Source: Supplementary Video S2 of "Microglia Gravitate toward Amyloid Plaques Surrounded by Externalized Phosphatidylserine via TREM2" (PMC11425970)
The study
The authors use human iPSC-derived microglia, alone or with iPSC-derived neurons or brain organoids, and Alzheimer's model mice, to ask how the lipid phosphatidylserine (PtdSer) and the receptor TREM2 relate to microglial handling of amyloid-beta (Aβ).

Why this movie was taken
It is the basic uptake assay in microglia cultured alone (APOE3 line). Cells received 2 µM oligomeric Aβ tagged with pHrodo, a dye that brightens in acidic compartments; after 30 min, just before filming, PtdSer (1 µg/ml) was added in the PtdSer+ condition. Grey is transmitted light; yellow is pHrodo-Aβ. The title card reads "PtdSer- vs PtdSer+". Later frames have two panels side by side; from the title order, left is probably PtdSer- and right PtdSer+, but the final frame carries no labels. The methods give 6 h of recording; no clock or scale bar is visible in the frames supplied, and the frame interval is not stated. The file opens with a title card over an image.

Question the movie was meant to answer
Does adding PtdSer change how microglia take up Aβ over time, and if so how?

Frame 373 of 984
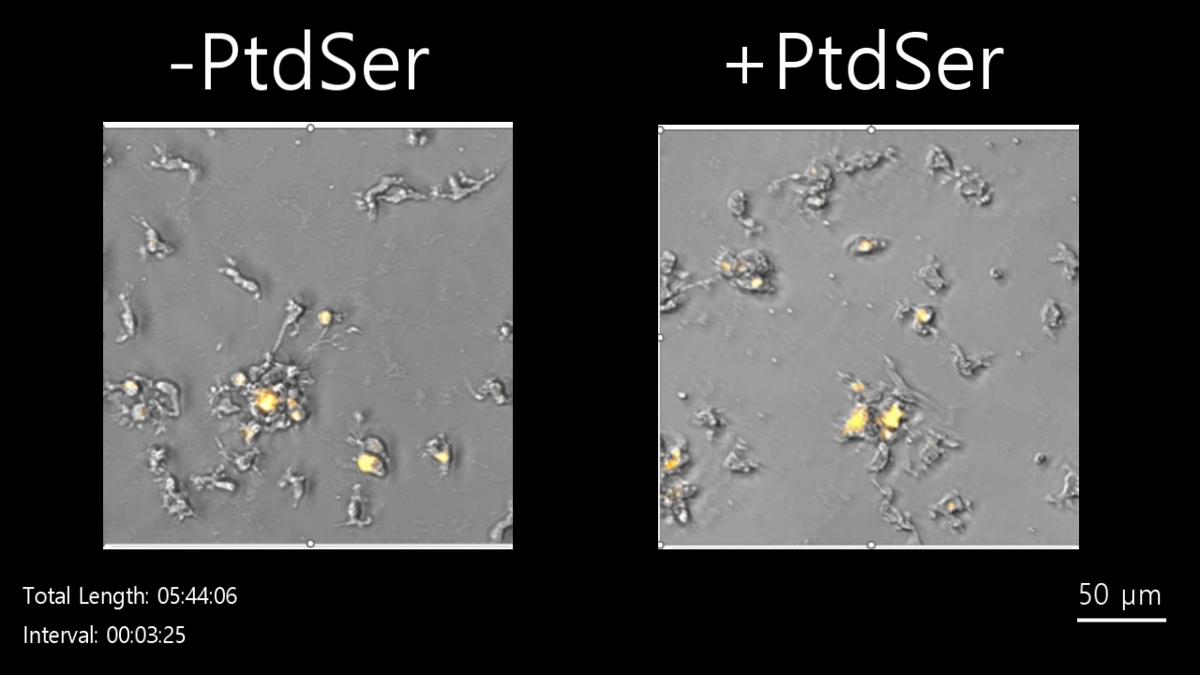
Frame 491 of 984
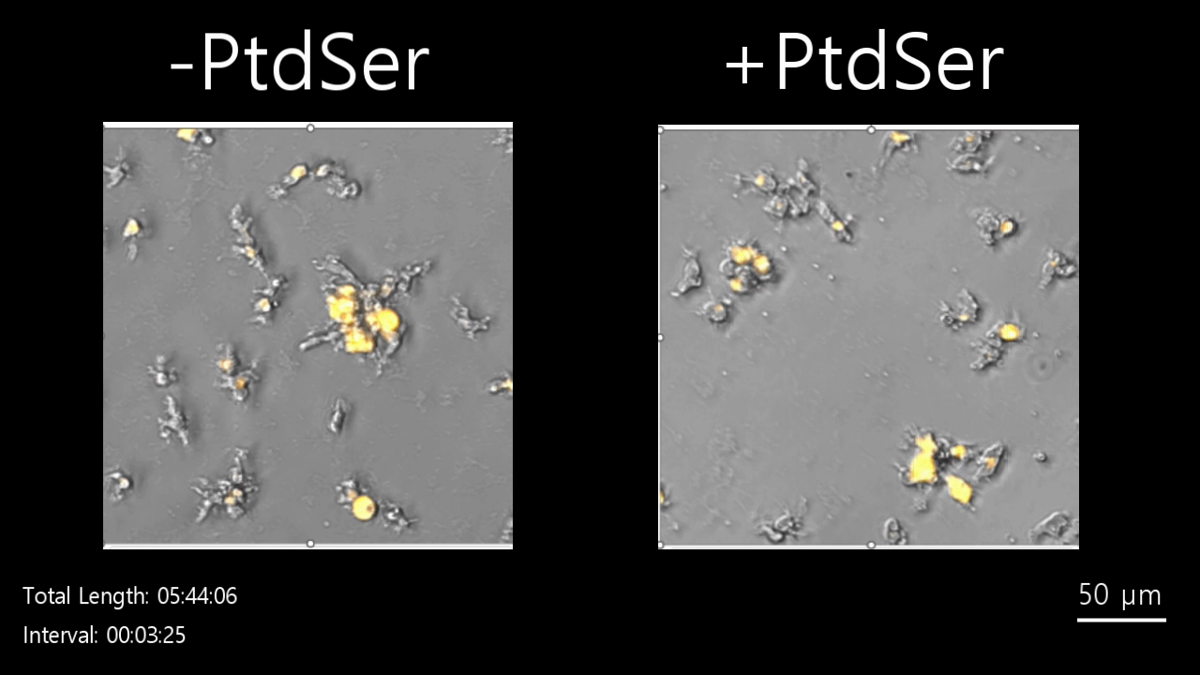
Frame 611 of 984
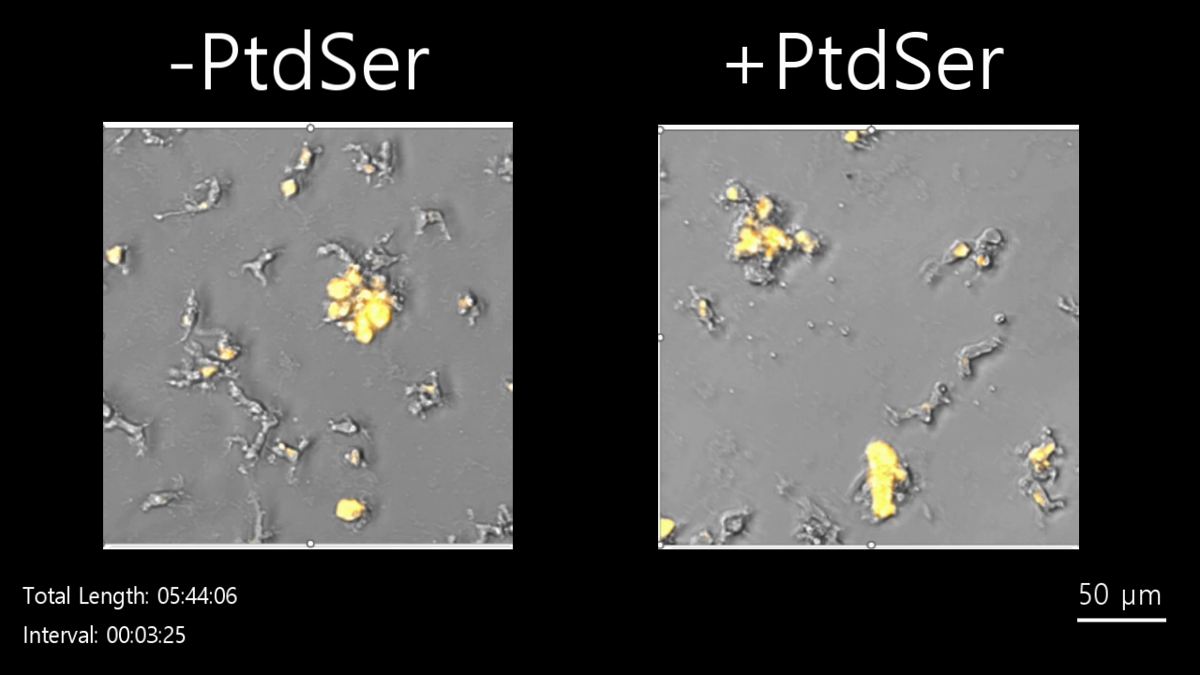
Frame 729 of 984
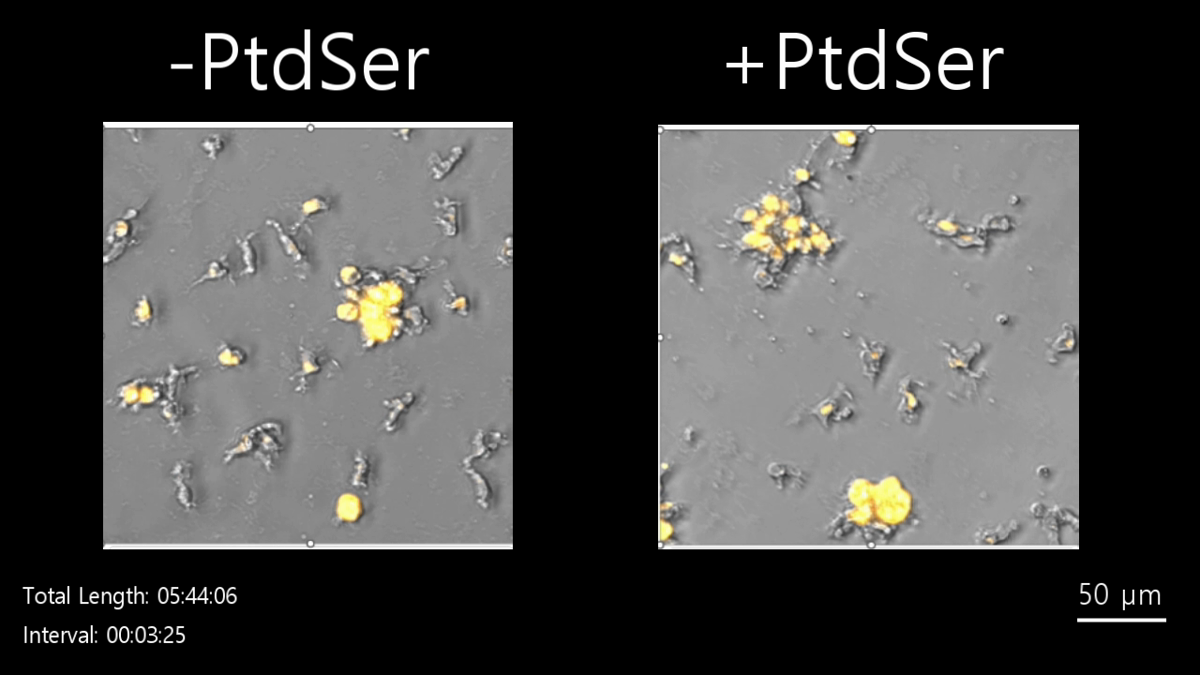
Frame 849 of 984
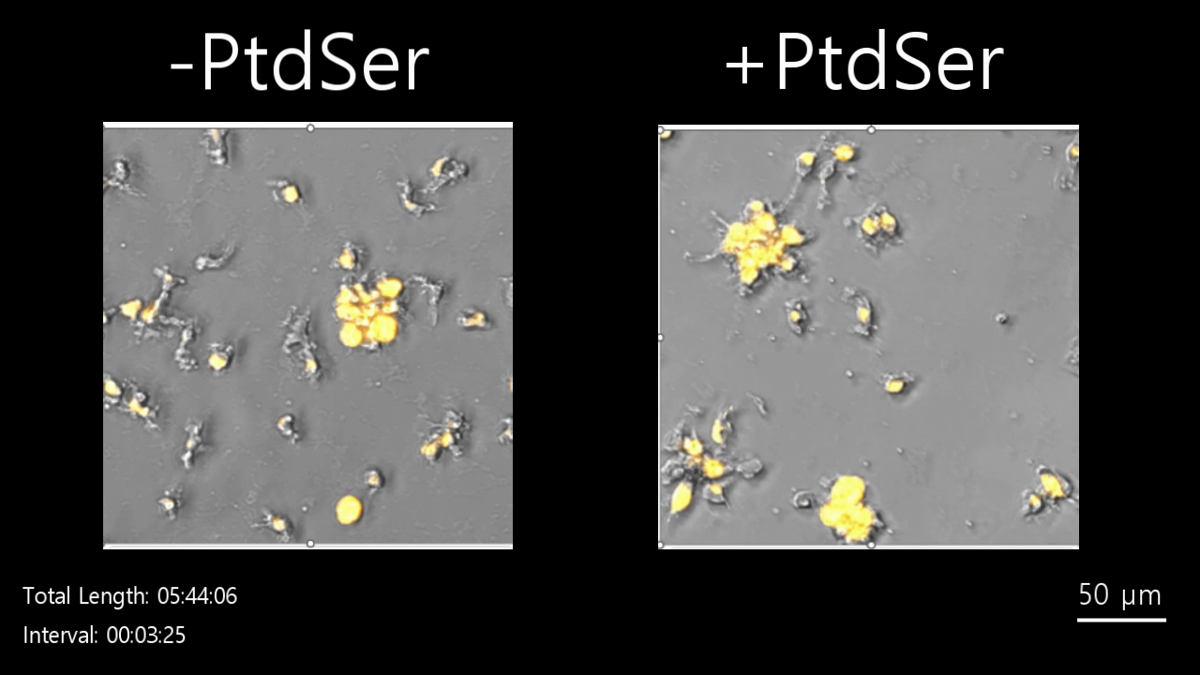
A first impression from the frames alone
An early, heavily loaded crawling microglia rounds into an immobile bright sphere that neighbours do not visibly clear for hours. Seen: one of the first bright single cells crawls and stretches, rounds up soon after frame 391, and stays as a bright sphere about 14-16 µm wide until the end, with neighbours touching it but no visible engulfment. Established: pHrodo dims near neutral pH, and dying cells usually lose acidic compartments and expose PtdSer. Inference: the persistent signal makes simple lysis less likely and suggests a living but arrested overloaded cell, a dying cell with intact acidic stores, or acid-retaining aggregated cargo. Display saturation could hide dimming. If the cell is dying, failure to clear it is notable in a culture of phagocytes, and its exposed PtdSer would contaminate the -PtdSer control.

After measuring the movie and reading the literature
Amyloid-filled microglia rounds up and stops; life untested
One immune cell that took up much amyloid early crawled, became a nearly stationary bright ball for about 3.3 hours while it went on changing outline, and was not visibly engulfed by neighbours; whether it was alive was not tested, and in this film heavily loaded cells were not slower as a group.

No viability, PtdSer or membrane probe was used in this movie, so whether the cell was alive, and why it stopped, is untested.

What is seen is real, in one cell. In the -PtdSer field an early bright microglia crawls and stretches, then from about frame 401 is a bright round body until recording ends near 903, about 3.3 h. Mean speed falls from 1.77 to 0.48 and then 0.35 um/min while background drift is about 3 pixels. The last 80 file frames are frozen.

The cell was not inert. It had rounded and stretched once before settling, later shifted about 10 um and flattened, and kept making small projections or blebs. Its yellow area more than doubled after rounding while its transmitted outline stayed at 14-16 um. Saturation prevents any test of dimming and may inflate the area. A living, attached, amoeboid cell fits best (about 55%), but a dying cell with intact acidic stores remains plausible (about 30%). In S3 one loaded cell rounds, spreads and moves again without measurable PSVue excess, so round and full need not mean dead; that rests on one cell followed by eye in a PtdSer-treated culture.

The idea that overload causes arrest was tested and not supported. Across 32 automatic tracks in both panels, load and speed were unrelated (rho 0.01). Only 1 of 7 large-load tracks was slow, this cell, against 3 of 25 small-load tracks. These are fragments from two fields.

Neighbours came close in about half of the images (31 of 59 by ring texture), and none enclosed the sphere by eye in 59 images. This is a clearance failure only if the cell was dying. Contamination of the control by its PtdSer is conjecture.

The paper prints the sphere, unmarked, in Fig 2a. A similar large bright ball appears in the APOE4 -PtdSer stills of Fig 6b, so the form may recur; two fields cannot show a link to the missing PtdSer, and the matching movie S7 could not be opened. Fig 5c is too coarse to judge. The Fig S9 death rule requires very short tracks and would miss this cell as written.

Nearest known work, PMC8372545, already reports microglia becoming amoeboid as pH-sensitive Aβ brightens. Death after Aβ uptake was proposed by the same senior author in 2016, as cited in PMC8737330 (original not opened). What remains is one well-tracked example of a known kind.

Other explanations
(1) Dying or dead cell with acidic stores still intact: about 30%. For: round, arrested, blebs, no recovery, no dye. Against: continued shape change, rising yellow area, no shrinkage.
(2) Sphere is cargo (corpse or aggregate) inside or capped by a thin phagocyte: about 10%. For: close granular neighbours at 375-503. Against: early signal lies in a crawling, stretching cell; no enclosing body seen in 59 images.
(3) Extracellular acid-retaining debris or aggregate: under 3%; it crawled and stretched first.
(4) Focus, drift or frozen-frame artefact before 903: under 3%. After 905 the stillness is an editing freeze.
'Failure to clear a dying cell' needs rival 1 and is not shown. 'Contaminates the -PtdSer control' has no data here.

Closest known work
Nearest opened: PMC8372545 (passages): pH-sensitive Aβ in BV2, N9 and HMC3 microglia; elongated cells become amoeboid as fluorescence rises. Same: rounding with loading. Left as new: only one iPSC-microglia followed for 3.3 h as a near-stationary ball.
PMC8737330 (passages): cites Baik, Kang, Son, Mook-Jung 2016 Glia (same senior author; original not opened) for microglial death after Aβ uptake; also reports Aβ-laden microglia moving in vivo, against load always stopping migration.
PMC5136556 (passages): monocytic cells largely keep viability with Aβ, fibrillar Aβ lowers it slightly; 10 uM, 24 h, bulk assay.
PMC11425970 (opened): source paper.

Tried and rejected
First tracker failed, redone in a check. Drift and repeated frames: not the cause before 903. Core dimming: not measurable, saturated. Load-arrest link: tested and not supported. Round-object search: sphere found in 25 of 27 sampled images from 461 on (missed at 563 and 717), no persistent isolated sphere in +PtdSer; clusters and panel edges hide candidates, so no condition difference is claimed. A second bright rounded body left the -PtdSer cluster, moving about 28 um in two intervals at 869-887 beside another cell, then stopped: self-movement versus towing unresolved. Three small bright tracks (31-37 um2 or so) were equally slow at 0.28-0.44 um/min, so low displacement is not specific. Nine literature searches gave no matching single-cell report.

